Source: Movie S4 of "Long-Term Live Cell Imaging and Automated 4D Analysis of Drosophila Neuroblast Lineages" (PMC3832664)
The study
The authors dissociate brains of third-instar Drosophila larvae, plate the cells on coated glass, and film neuroblasts (neural stem cells) and their progeny for up to 24 h by spinning-disk confocal microscopy. Type II neuroblasts produce intermediate neural progenitors (INPs).

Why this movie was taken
To follow a reporter of the transcription factor gene earmuff (erm) in a living type II lineage in culture. No mutant or drug treatment is described. Red is nuclear RFP (stinger::RFP) driven by wor-Gal4 ase-Gal80, used to identify the type II neuroblast; in this system a nuclear label spreads through the cell when the nuclear envelope breaks down at division. Green is membrane-tethered CD8::GFP under erm control (R9D11-CD8::GFP in the text; the caption says erm-Gal4). Single panel. The methods give a z-stack every 3 min, with 1 µm steps, shown as maximum projections; no clock is printed. Scale bar 22 µm.

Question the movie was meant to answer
In which cells of the cultured lineage, and when, is the erm reporter expressed?

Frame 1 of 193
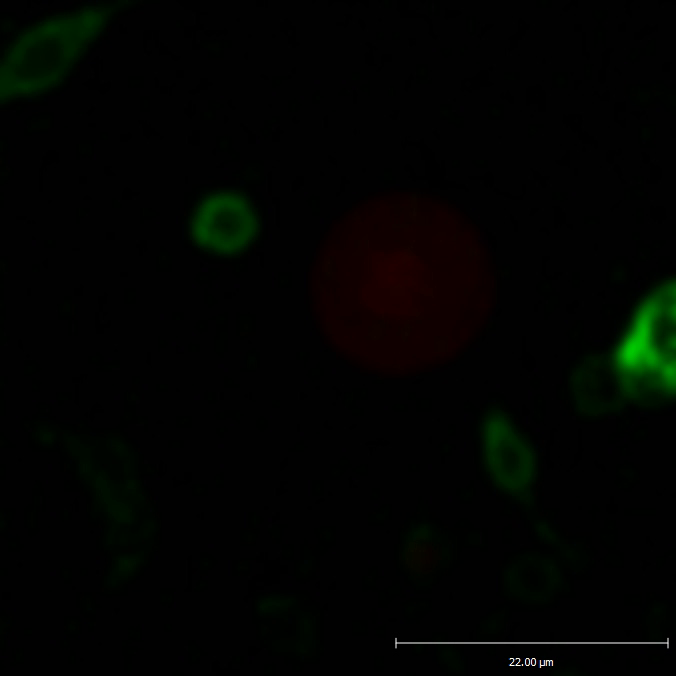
The large central cell is a type II neuroblast, a stem cell that divides asymmetrically to renew itself and bud off a smaller immature INP. In the larval brain, that daughter matures over several hours, switches on erm, and then divides a few times into ganglion mother cells, which yield neurons or glia. Erm is known to restrict INP potential and stop reversion to a neuroblast. The culture, stripped of its normal tissue niche, will test whether newborn daughters still switch on the erm reporter, and after what delay; membrane GFP must accumulate first, so its signal will lag behind enhancer activation.

Right now the neuroblast is probably in mitosis: it is round, about 15 µm across, and its stinger::RFP fills the whole cell instead of being confined to a nucleus, as expected after envelope breakdown. The slightly stronger central signal may be RFP retained around the chromosomes or spindle. It shows no detectable erm reporter, and no daughter is attached yet. Separate neighbours do carry CD8::GFP at their membranes, including a small round cell and tapered cells, one with a thin process suggesting a neuron. They are probably older progeny from dissociated lineages, in which stable GFP may outlast erm activity.

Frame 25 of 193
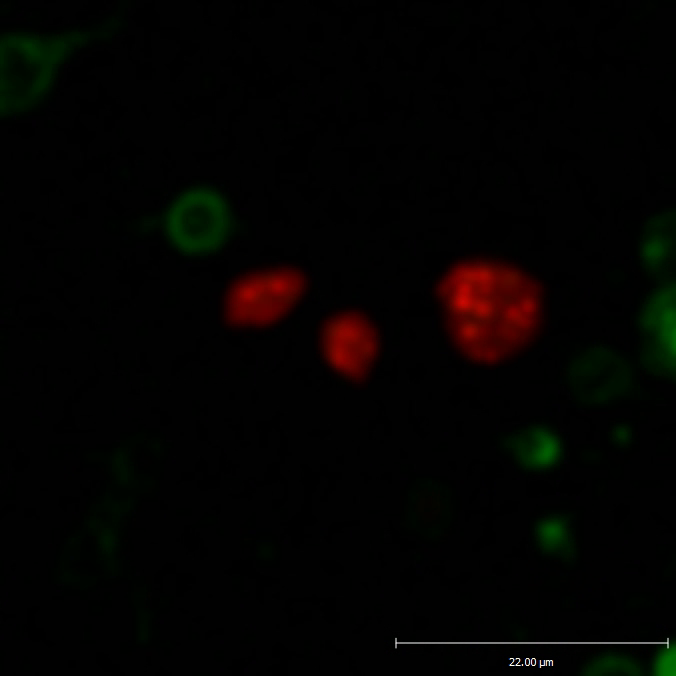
The neuroblast has completed two asymmetric divisions about an hour apart, fast enough to show that it keeps cycling without its niche. RFP returned to a large nucleus and one small daughter nucleus within about 12 minutes, confirming that the cell was mitotic at the start. At about 60 minutes RFP dispersed through the neuroblast again while a second small nucleus formed beside it, so this was late mitosis, and now all three nuclei are compact. The second daughter lies on the same side as the first, suggesting (from two divisions only) a retained polarity axis.

The first daughter drifted off and returned before the second division, perhaps on an elastic tether or by moving itself. Both daughters carry RFP, probably largely inherited. Neither has a CD8::GFP membrane outline; a patch briefly touching the older one did not persist and probably belonged to another cell. At roughly an hour old, the older daughter is probably still an immature INP.

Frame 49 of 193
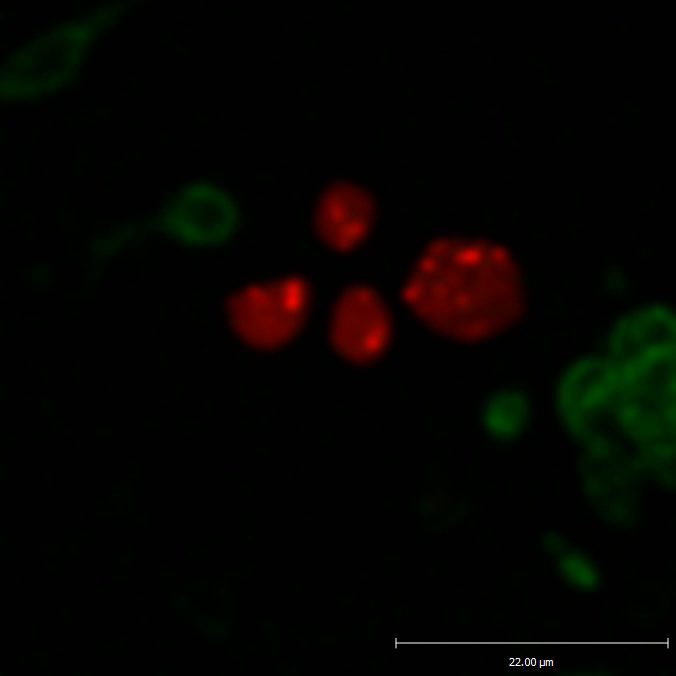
The neuroblast completes a third asymmetric division, about 50 minutes after the second, so its cycle remains fast without the niche. At about 108 minutes its RFP thins to a faint haze across a rounded cell some 13 µm wide, as expected once the envelope opens and nuclear protein dilutes into the cytoplasm. By 120 minutes RFP has been re-imported into a large nucleus and a new small one. The neuroblast nucleus then swells again, probably preparing for another cycle. The third daughter lies on the same general side as its sisters, supporting a retained polarity axis, though cells can shift after birth.

Both older daughters keep intact nuclei throughout, with no sign of division. Even the eldest, now just over two hours old, lacks a CD8::GFP outline, consistent with immature INPs that have yet to activate erm or accumulate enough reporter. Neighbouring cells remain clearly GFP-positive, so detection has not failed; one extends a thin process, probably a neurite.

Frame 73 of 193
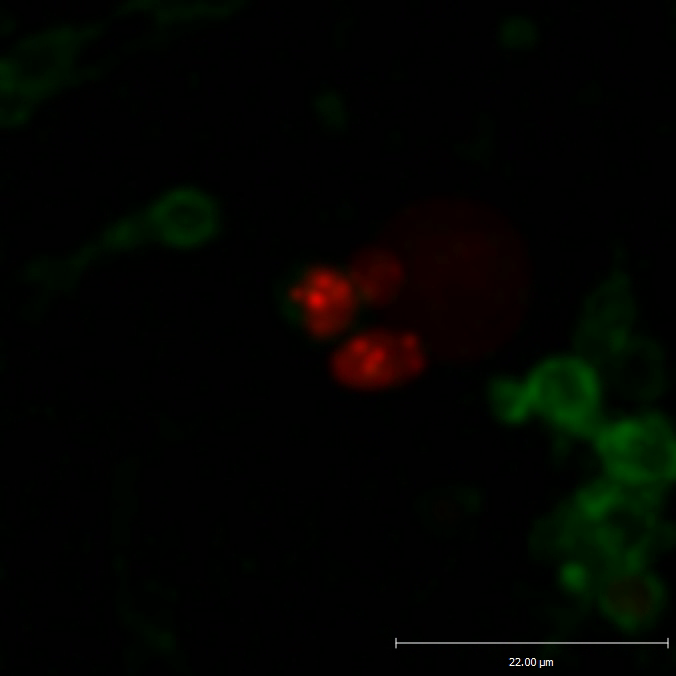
The neuroblast completes a fourth asymmetric division and enters a fifth, so it still cycles about every 54 minutes. RFP disperses through the rounded cell by 162 minutes; at 168 minutes it is already gathering in a re-forming stem-cell nucleus, and by 171 to 180 minutes a large nucleus and a fourth small one are established on the usual side. At 216 minutes RFP is again a faint haze across a rounded cell about 13 µm wide. The daughters bunch together at both mitoses and had spread apart again after the first, so neuroblast rounding may shift them through adhesions.

The erm reporter may now be starting: from about 210 minutes a thin, faint CD8::GFP rim surrounds the outermost small nucleus, the eldest daughter, about 3.5 hours old. No GFP-positive neighbour touches it, favouring its own expression, but the rim must persist. Its bright RFP is probably carryover, which would outlast any Gal80 shutdown. The second and third daughters overlap in one RFP patch, and the dimmer nucleus beside the rounding neuroblast is probably the fourth, already nearly 50 minutes old.

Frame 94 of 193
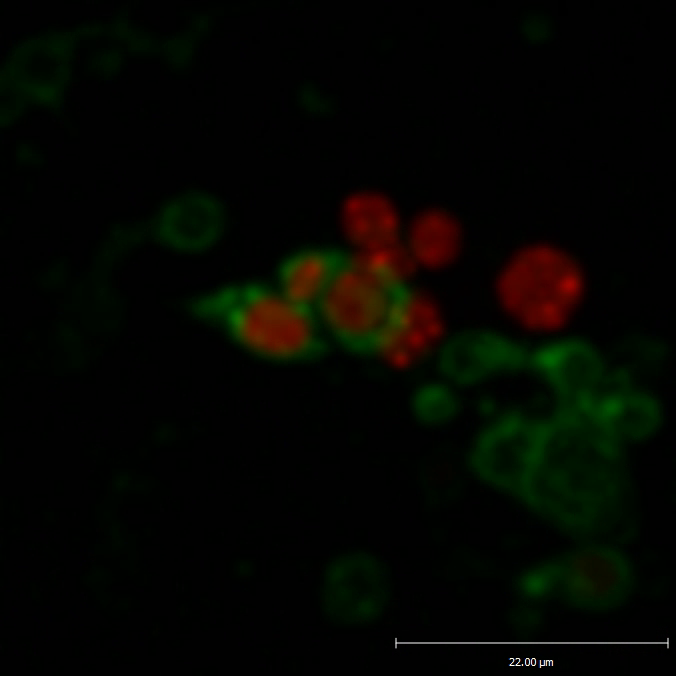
The oldest daughter has matured into a dividing INP, and its erm reporter is genuine: the faint CD8::GFP rim persisted and closed around the cell by about 222 minutes. By 234 minutes this cell has rounded into a GFP-outlined sphere and its RFP has dispersed, the sign of mitosis; at 240 it cleaves. By 243 to 246 minutes two GFP-positive cells with unequal nuclei have replaced it, probably the self-renewed INP and a smaller ganglion mother cell that inherited membrane GFP. The reporter therefore came on before the first INP division, which began 3.8 hours after birth. The larger cell then extends a tapered GFP-positive protrusion.

The second daughter gains a rim that is nearly complete by about 252 minutes and strongly outlined by 279, a lag of just over three hours. This age order favours a maturation timer that runs without the niche.

The neuroblast completes its fifth and sixth divisions, still about 54 minutes apart. It and its four younger daughters show no clear reporter of their own.

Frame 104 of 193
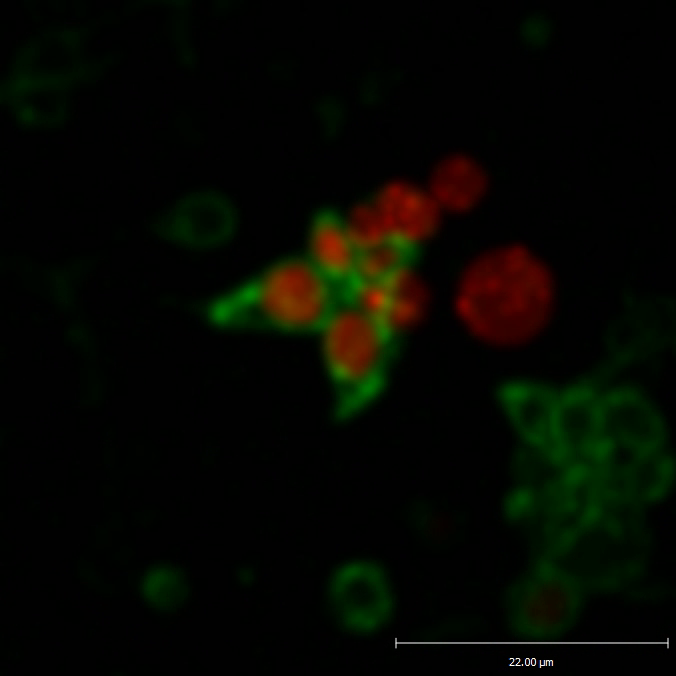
The second daughter, now a mature INP, repeats the eldest's program and divides for the first time. By 282 minutes its RFP has spread through the rounded, CD8::GFP-outlined cell as the nuclear envelope opens, and by 288 minutes the cell has elongated. By 291 to 294 minutes two GFP-positive cells with unequal nuclei have replaced it, probably the renewed INP and a smaller ganglion mother cell with inherited membrane GFP.

Its division begins 48 minutes after its elder sister's, close to the spacing of their births, and its reporter appeared about half an hour beforehand. This strengthens the case for a maturation timer of nearly four hours started at birth. By 300 minutes the larger product also sends out a tapered protrusion; its function is unclear, perhaps adhesion or exploration of the glass.

The neuroblast stays in interphase, its nucleus enlarging, and it remains reporter-negative. The third daughter, pressed against the new INP and over three hours old, still has an intact nucleus and no GFP along its free side facing the neuroblast; the GFP over its other edge comes from the touching INP-derived cells. The three younger daughters show no clear rim.

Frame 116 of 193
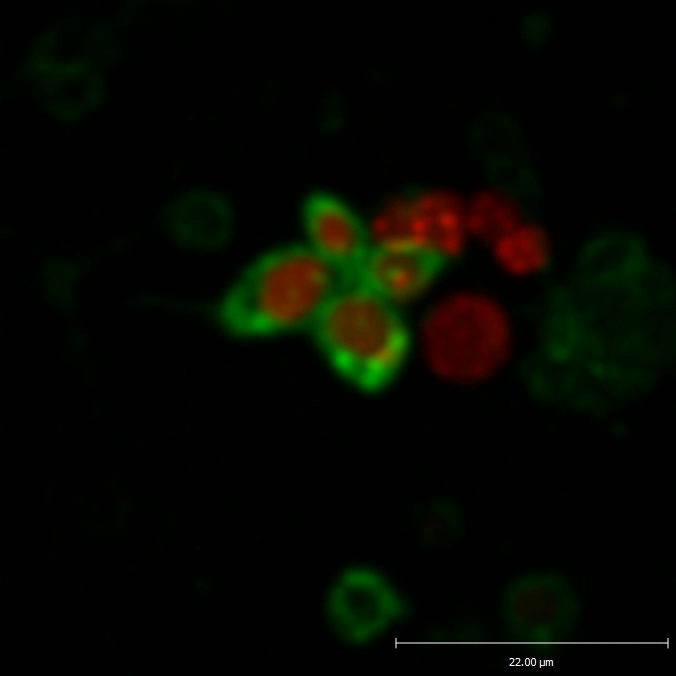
The third daughter divides for the first time, without any detectable erm reporter of its own. By 324 minutes its RFP has dispersed through a rounded cell pressed between the second INP and the neuroblast; at 327 the cell is elongated beneath that INP, and by 330 to 333 minutes a larger nucleus overlaps the INP's nucleus and a smaller one lies beside the INP's sister, probably a renewed INP and its ganglion mother cell. Envelope breakdown comes 3.5 hours after birth, close to its elder sisters at 3.7 to 3.8 hours. Its free side carries no CD8::GFP, whereas both sisters were fully outlined at this stage, so the mitotic timer runs on schedule while the reporter can lag far behind or fail.

The neuroblast completes its seventh asymmetric division almost together with it, so its roughly hourly cycle still holds. At 327 minutes its RFP is a broad haze; by 333 minutes a compact stem-cell nucleus has re-formed with a small new nucleus on the usual side, and the neuroblast nucleus swells from about 5 to 7 µm by 345. It still shows no reporter.

The first two INPs stay CD8::GFP-positive and largely withdraw their tapered protrusions, so these are reversible shape changes rather than committed neurites. The other younger daughters lack clear rims.

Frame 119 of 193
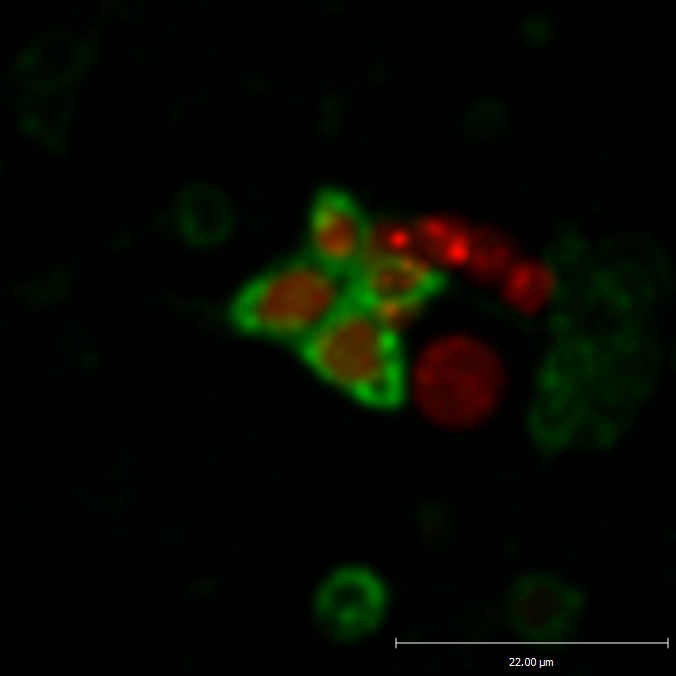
The lineage is between divisions: over these nine minutes no cell divides and no new cell clearly switches on the erm reporter. The neuroblast stays in interphase and reporter-negative, with RFP confined to an intact round nucleus that is at most slightly larger, near 7 µm, as expected about 20 minutes after its last division.

The second INP briefly rounds its leading end, then spreads into an angular, CD8::GFP-edged foot. This supports reversible remodelling, probably driven by actin and adhesion to the glass. The larger nucleus from the third daughter's division still overlaps it, so the two together look like one elongated RFP body inside a GFP outline that probably belongs mainly to the second INP.

The fourth to seventh daughters loosen from a bunch into a chain of four RFP nuclei without clear rims, with only a faint haze of GFP around the oldest pair. The fifth, small RFP patch wedged beside the GFP-outlined ganglion mother cell is probably the smaller product of the third daughter's recent division; GFP there cannot be separated from its neighbours' membranes in projection.

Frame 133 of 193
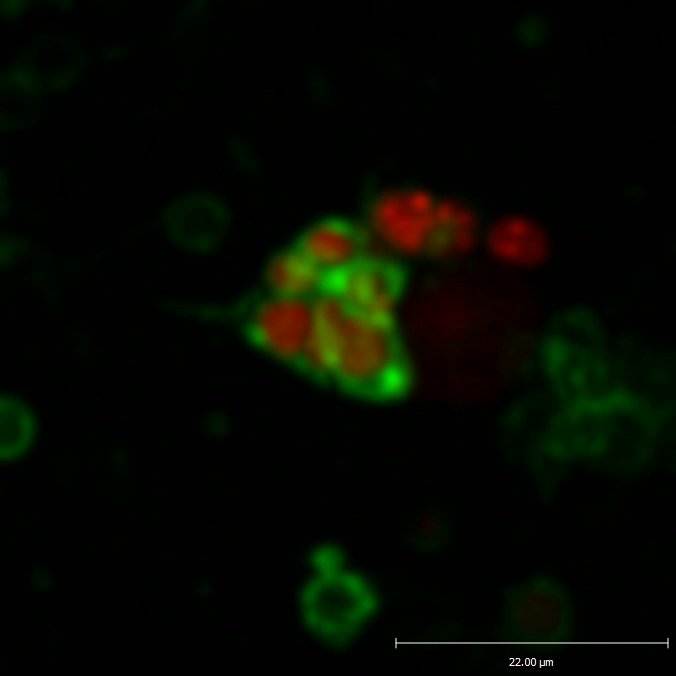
Two progeny enter mitosis in this interval, one for the second time and one for the first. By 369 minutes the CD8::GFP-positive INP farthest from the neuroblast, the eldest, loses its compact nuclear RFP as the envelope opens. By 375 minutes it is separating, and by 378 to 381 minutes RFP has returned to a larger nucleus in the outer cell and a smaller one nearby, probably the renewed INP and a new ganglion mother cell. Its cycle lasted about 2.2 hours, more than twice the neuroblast's. Both products carry the reporter, at least partly by inheritance.

At 390 minutes the fourth daughter, at the INP end of the young chain, also disperses its RFP, 3.7 hours after birth and so on the same schedule as its elder sisters. Only weak GFP lies along its free margin, in contact with brighter neighbours, so it has at most a weak reporter of its own.

The neuroblast, its nucleus intact at 393 minutes, enters its eighth mitosis by 396: RFP thins to a faint haze, 69 minutes after the previous envelope breakdown. It remains reporter-negative. The fifth daughter, now the first in the remaining chain, shows a faint ring of GFP from about 390 minutes, perhaps an early reporter.

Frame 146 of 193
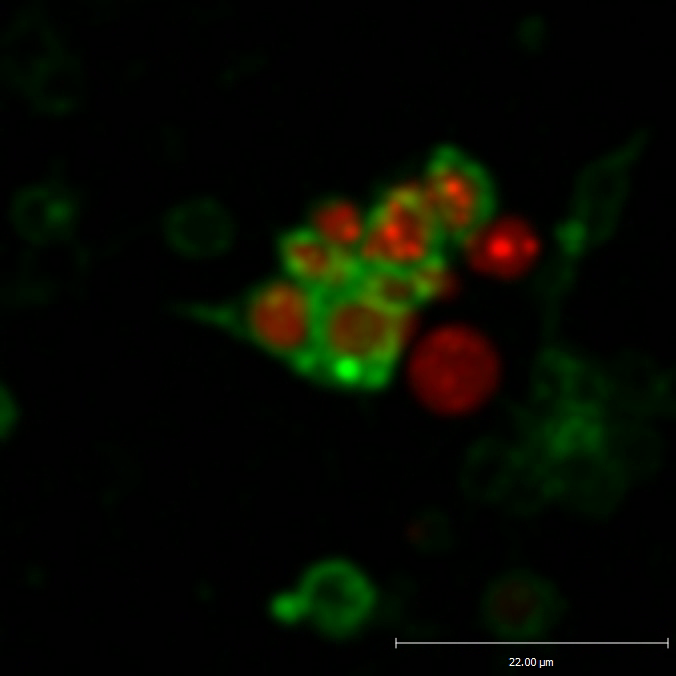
A further daughter now clearly switches on the erm reporter, and sooner after birth than its sisters. The outermost small cell, which tracks back through the chain to the sixth birth near 276 minutes, is at most faintly edged at 405 to 408 minutes and has a closed CD8::GFP rim by 411 to 417 that strengthens to 435. It stands away from the INP cluster, so borrowed membrane signal is unlikely. Its lag is therefore only about 2.3 hours, well under that of the first two. The fifth daughter, between it and the INPs and nearly an hour older, has only a faint ring with GFP patches along its edge.

The fourth daughter's mitosis ends, with RFP back in compact nuclei by about 399 to 402 minutes; crowding obscures which product is which, and no strong rim of their own can be assigned. The neuroblast finishes its eighth asymmetric division. By 402 minutes RFP gathers in a small stem-cell nucleus and a dim newborn nucleus on the usual side, and the neuroblast nucleus swells to about 7 µm by 435. The newborn joins the seventh daughter beside the neuroblast, and this pair, like the neuroblast, has no rim of its own. Neither of the first two INPs visibly divides.

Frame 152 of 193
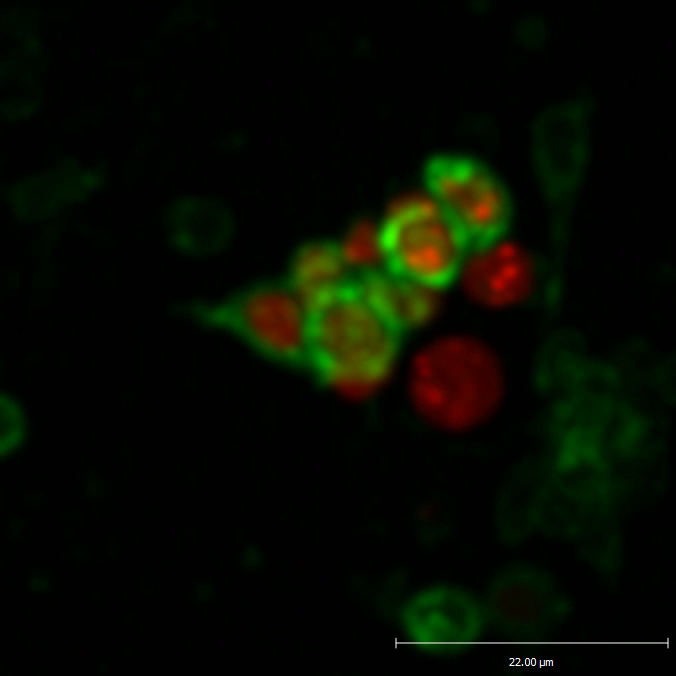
The fifth daughter completes its switch-on of the erm reporter. This cell, between the outermost daughter and the INPs, had only patchy CD8::GFP at 435 minutes, but it has a nearly continuous rim by 441 to 444 that brightens to 453. It is then about 3.7 hours old, yet its rim closes roughly half an hour after that of its younger sister, the sixth daughter, whose own rim also strengthens. Reporter onset therefore does not strictly follow birth order; daughters differ in when the enhancer is activated or in how fast membrane GFP accumulates.

The neuroblast stays in interphase with an intact nucleus about 7 to 7.5 µm wide, and neither it nor the younger pair beside it has a clear rim. The pair briefly separates into a brighter and a dimmer nucleus, the seventh and eighth daughters, before overlapping again.

The second INP pulls in its angular foot and rounds up, perhaps approaching its next division, though its RFP has not clearly dispersed. An RFP nucleus emerges from beneath it by 447 minutes. It is probably the renewed INP of the third daughter, which has overlapped this cell since its own division, and the part that projects beyond the GFP outline carries no rim, so it still lacks a detectable reporter.

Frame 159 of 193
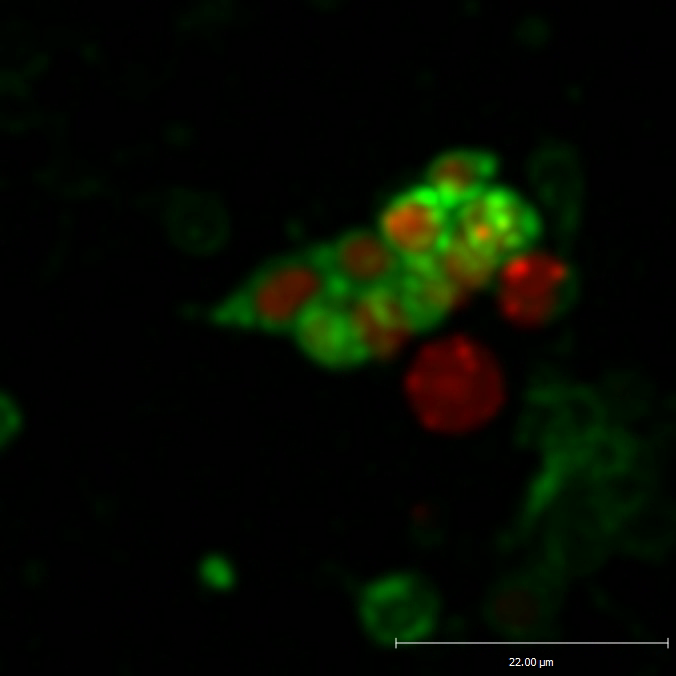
Two erm-positive cells divide within about a quarter of an hour. The fifth daughter, whose CD8::GFP rim closed by 444 minutes, rounds and disperses its RFP by 456, then stretches into two GFP-outlined lobes at 462. By 465 minutes a small outer cell and a larger inner one have replaced it; a bright nucleus that overlaps it throughout never loses its RFP and so belongs to a neighbour. This first division starts 3.9 hours after birth, in line with the older daughters despite its late reporter.

The second INP, already rounded, loses its nuclear RFP by 468 minutes, elongates at 471 and by 474 is split into two GFP-bounded cells. The RFP nucleus lying between and below them persists throughout and is probably the unlabelled INP of the third daughter. The second INP's cycle took about three hours, against just over two for the eldest's, so INPs cycle slowly and variably.

The outermost, sixth daughter's GFP becomes brighter and more punctate, but it has not divided. The neuroblast, still rimless, keeps an intact nucleus now near 8 µm wide almost 80 minutes after its last envelope breakdown, so its cycle has lengthened. The young pair beside it has no clear rim; faint GFP at its edge may come from adjoining cells.

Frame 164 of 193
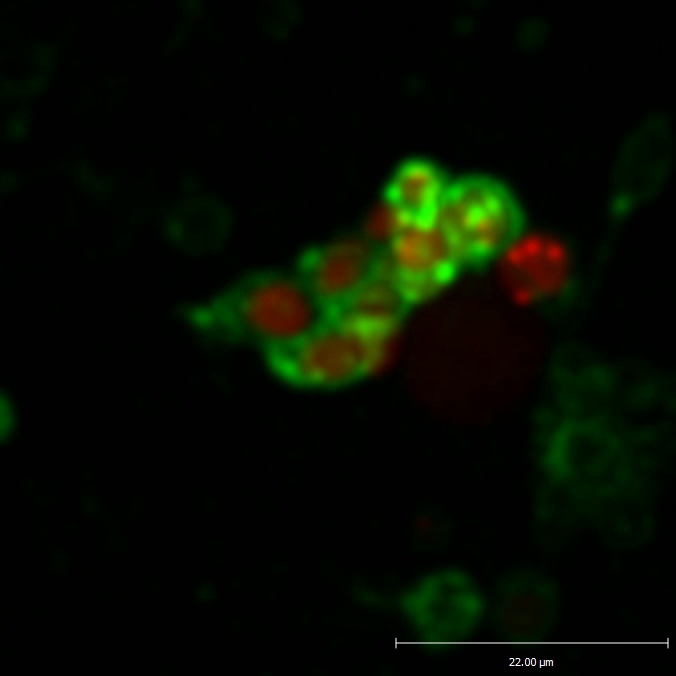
The neuroblast enters its ninth mitosis. Its nucleus is still sharp and about 8 µm wide at 483 minutes; at 486 RFP dims as a haze leaks into the cytoplasm, and by 489 it fills a sphere of roughly 11 to 12 µm. The envelope probably becomes permeable before nuclear contents fully mix. Bright spots at the nuclear edge vanish at the same time, so whatever held RFP there is lost. About 90 minutes after its previous envelope breakdown, the stem cell is clearly slower than its early 50 to 60 minute pace, and still reporter-negative.

The INP nearest it completes division: RFP returns to a nucleus in the spreading outer product by 477 to 480 minutes and to a smaller one beside it, probably the ganglion mother cell. Both keep CD8::GFP.

The outermost daughter stays undivided with punctate GFP, perhaps in internal vesicles. The young daughter next to the neuroblast remains rimless, while another RFP patch at the cluster's far edge has no assignable membrane.

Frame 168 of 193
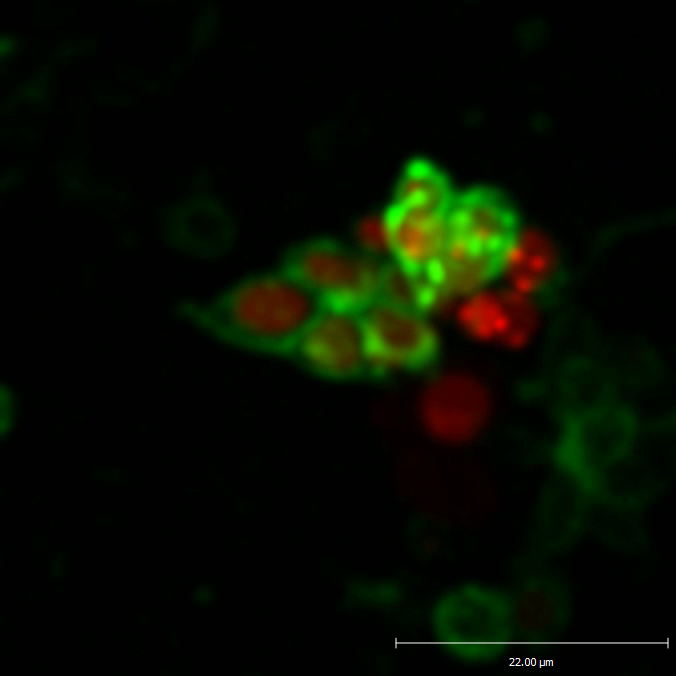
The neuroblast completes its ninth asymmetric division, so its longer cycle was a delay rather than an exit from proliferation. The cell stays round and open to about 492 minutes. By 495 RFP collects in a stem-cell nucleus about 4.5 µm wide and in a smaller, smooth newborn nucleus on the usual side, roughly nine minutes after envelope breakdown. Import and regrowth then widen the neuroblast nucleus to about 5.5 µm by 501, while a faint haze remains in its cytoplasm.

The single young daughter noted beside the neuroblast was two overlapping cells, since two spotted nuclei separate at 492 minutes. They are probably the seventh and eighth daughters, roughly 2.8 and 1.7 hours old. The eighth, which the newborn now overlaps, has no CD8::GFP rim; the seventh has only a faint crescent on its outer side, too weak to call while GFP-positive cells lie so close.

As the neuroblast rounds away, a GFP-bounded cell at the INP cluster's edge becomes distinct, probably uncovered rather than newly reporter-positive. The sixth, outermost daughter remains undivided.

